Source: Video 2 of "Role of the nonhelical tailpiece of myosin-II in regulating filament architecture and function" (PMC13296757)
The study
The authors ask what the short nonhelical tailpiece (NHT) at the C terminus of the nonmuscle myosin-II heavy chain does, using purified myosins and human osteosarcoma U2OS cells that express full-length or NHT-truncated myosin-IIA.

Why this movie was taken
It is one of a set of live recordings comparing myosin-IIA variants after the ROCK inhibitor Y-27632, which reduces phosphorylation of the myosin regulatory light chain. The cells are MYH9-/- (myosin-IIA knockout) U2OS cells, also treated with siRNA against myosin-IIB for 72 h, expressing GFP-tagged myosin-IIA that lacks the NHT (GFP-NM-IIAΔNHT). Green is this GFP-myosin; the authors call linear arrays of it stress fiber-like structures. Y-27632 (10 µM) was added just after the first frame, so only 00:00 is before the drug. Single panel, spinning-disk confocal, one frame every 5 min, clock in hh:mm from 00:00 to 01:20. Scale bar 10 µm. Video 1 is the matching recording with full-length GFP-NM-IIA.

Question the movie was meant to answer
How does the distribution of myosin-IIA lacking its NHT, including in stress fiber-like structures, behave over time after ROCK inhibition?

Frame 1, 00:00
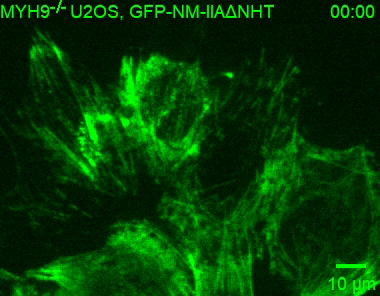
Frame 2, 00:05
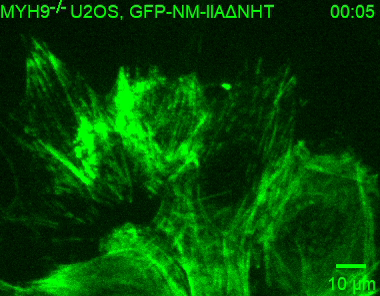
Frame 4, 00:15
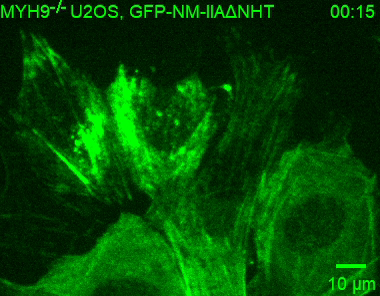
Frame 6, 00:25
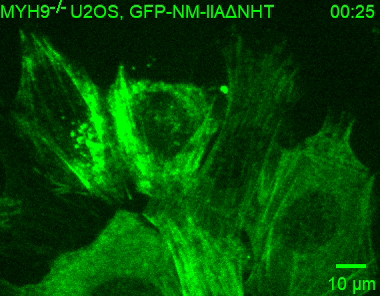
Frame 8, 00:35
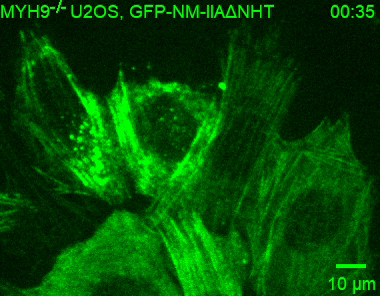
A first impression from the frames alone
Coarse, short beaded arrays are replaced by long, fine, nearly parallel fibers under ROCK inhibition. Frames show short separated dashes in the dim cell at 00:00 to 00:05, finer fibers by 00:15, and a broad fan of thin continuous lines from about 00:35 onward. The cell below also goes from irregular strands to closely spaced longitudinal fibers. Relaxation alone would be expected to lose order. Inference: less lateral stacking of filaments with continued actin binding, or redistribution of truncated filaments along thinner actin bundles as the cell spreads, could produce it.

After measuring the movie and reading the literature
Scattered myosin dashes become aligned lines despite drug
After a drug that relaxes cells, one clear cell carrying a shortened myosin exchanged short scattered dashes for fainter, longer, parallel lines; the paper already reports new myosin fibre assembly under this drug, and neither true thinning nor a role for the missing tail could be tested here.

What this movie cannot test comes first: actin was not imaged, there is no untreated movie or focal stack, and expression is not matched. Cause and tail dependence therefore stay open.

A relaxed cell would be expected to lose ordered myosin. In the dim cell behind the upper one, tail-truncated myosin sits in short scattered dashes before and just after ROCK inhibitor. Haze rises and, from about 30 min, long parallel lines fan along the direction in which the cell advances. In its lamella, orientation coherence rises from 0.30 to about 0.54 and continuity over 2.7 µm from nil to 0.3-0.6. Following the moving edge agrees to frame 10, and added noise, lower contrast or blur do not mimic it. The cell's body, however, shows no lasting coherence gain.

The clear conversion is 1 of 5 truncated-myosin cells measured. The right cell also gains order; the lower cell only in its upper part, its main bundles being parallel already; in Video 4 one cell gains slightly and another only transiently. Unmeasured cells include several that turn diffuse or aggregated. 'Fine' is not shown: widths of 2-2.5 pixels sit near the sampling limit.

Full-length myosin weakens any tail-specific reading. No net coherence gain occurs in 0 of 4 regions' favour, that is, none of four ends more coherent; but all four rise briefly at frames 2-3, one (Video 3 left) ends with greater continuity, and a dim Video 1 cell passes from dashes to lines before fading. Part of that early rise may be a focus or exposure step at drug addition, since a nucleus appears abruptly in Video 1.

My preferred account, for the dim cell, is partial disassembly followed by retention or re-assembly of myosin along spreading-aligned bundles; lines on newly covered ground support movement or re-assembly. Tail-independent realignment is the main rival. Less stacking fits poorly, because the paper's micrographs of drug-treated truncated myosin, in wild-type cells, show thickened, stacked filaments.

The paper states that Videos 1 and 2 show de novo stress-fibre assembly at distinct locations under the inhibitor, and its fixed cells show a similar sparse-to-fine difference without comment. Longitudinal myosin chains are known after blebbistatin washout. What remains is a measured rise of alignment and continuity, clear in one cell: a small refinement needing live actin, z-stacks, untreated cells and matched full-length controls.

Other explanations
1. Relaxation and spreading realign or stretch existing arrays, independent of the tail (about 25% as sole cause). For: brief order gain in 4 of 4 full-length ROIs, dash-to-line change in a full-length dim cell. Against: bright full-length cells then lose order; lines appear on newly covered ground.

2. Reduced lateral stacking, the reader's first mechanism (under 10%). For: dashes dim. Against: width unresolved; the paper's EM of ΔNHT after Y-27632, in WT cells, shows thickened, stacked filaments on stress fibres.

3. Focus, height or exposure change (about 10% as main cause; likely contributes at frames 1-3). For: single plane; whole-field jump between frames 1 and 2; a nucleus absent at frame 1 of Video 1 appears at frame 2; early rises in full-length ROIs have the same timing. Against: the dim-cell change continues to about 30 min, and blur does not reproduce it. A slow plane change is not excluded.

4. Display scaling or noise: not supported by the controls in a check.

5. Ordinary remodelling without drug: cannot be excluded; one pre-drug frame.

Percentages are rough and overlapping.

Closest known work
Nearest: PMC13296757 (source; opened). Same cells, drug and movies; reports retention and de novo stress-fibre assembly. Left as new: only the measured rise of alignment and continuity, clear in one cell.

PMC3396643 (opened by passages): after blebbistatin washout NMII filaments form longitudinal chains, not stacks, with thin straight actin bundles present. Same: chain-like myosin during reassembly. Differs: drug removed, other cells, full-length myosin.

PMC7415145 (opened by passages): Y-27632 destabilises fibres, central more than peripheral, and speeds NM2 diffusion. Differs: no alignment gain, no truncation.

PMC4559901, PMC8391736, PMC7365473, PMC13031461: search abstracts only, not opened.

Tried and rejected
Single fixed ROIs: position-sensitive; replaced by jittered and edge-following ROIs, but the unfavourable dim-body result is reported. Width as thinning: at the sampling limit. Debris blob as focus gauge: saturated, switched objects. Video 1 dim-cell ROI in a check includes the scale bar and label; the replacement tail ROI includes a neighbour's edge, so that cell is judged mainly by eye. Noise, contrast and blur did not reproduce the change. Two searches for minifilament-stack papers did not return them.

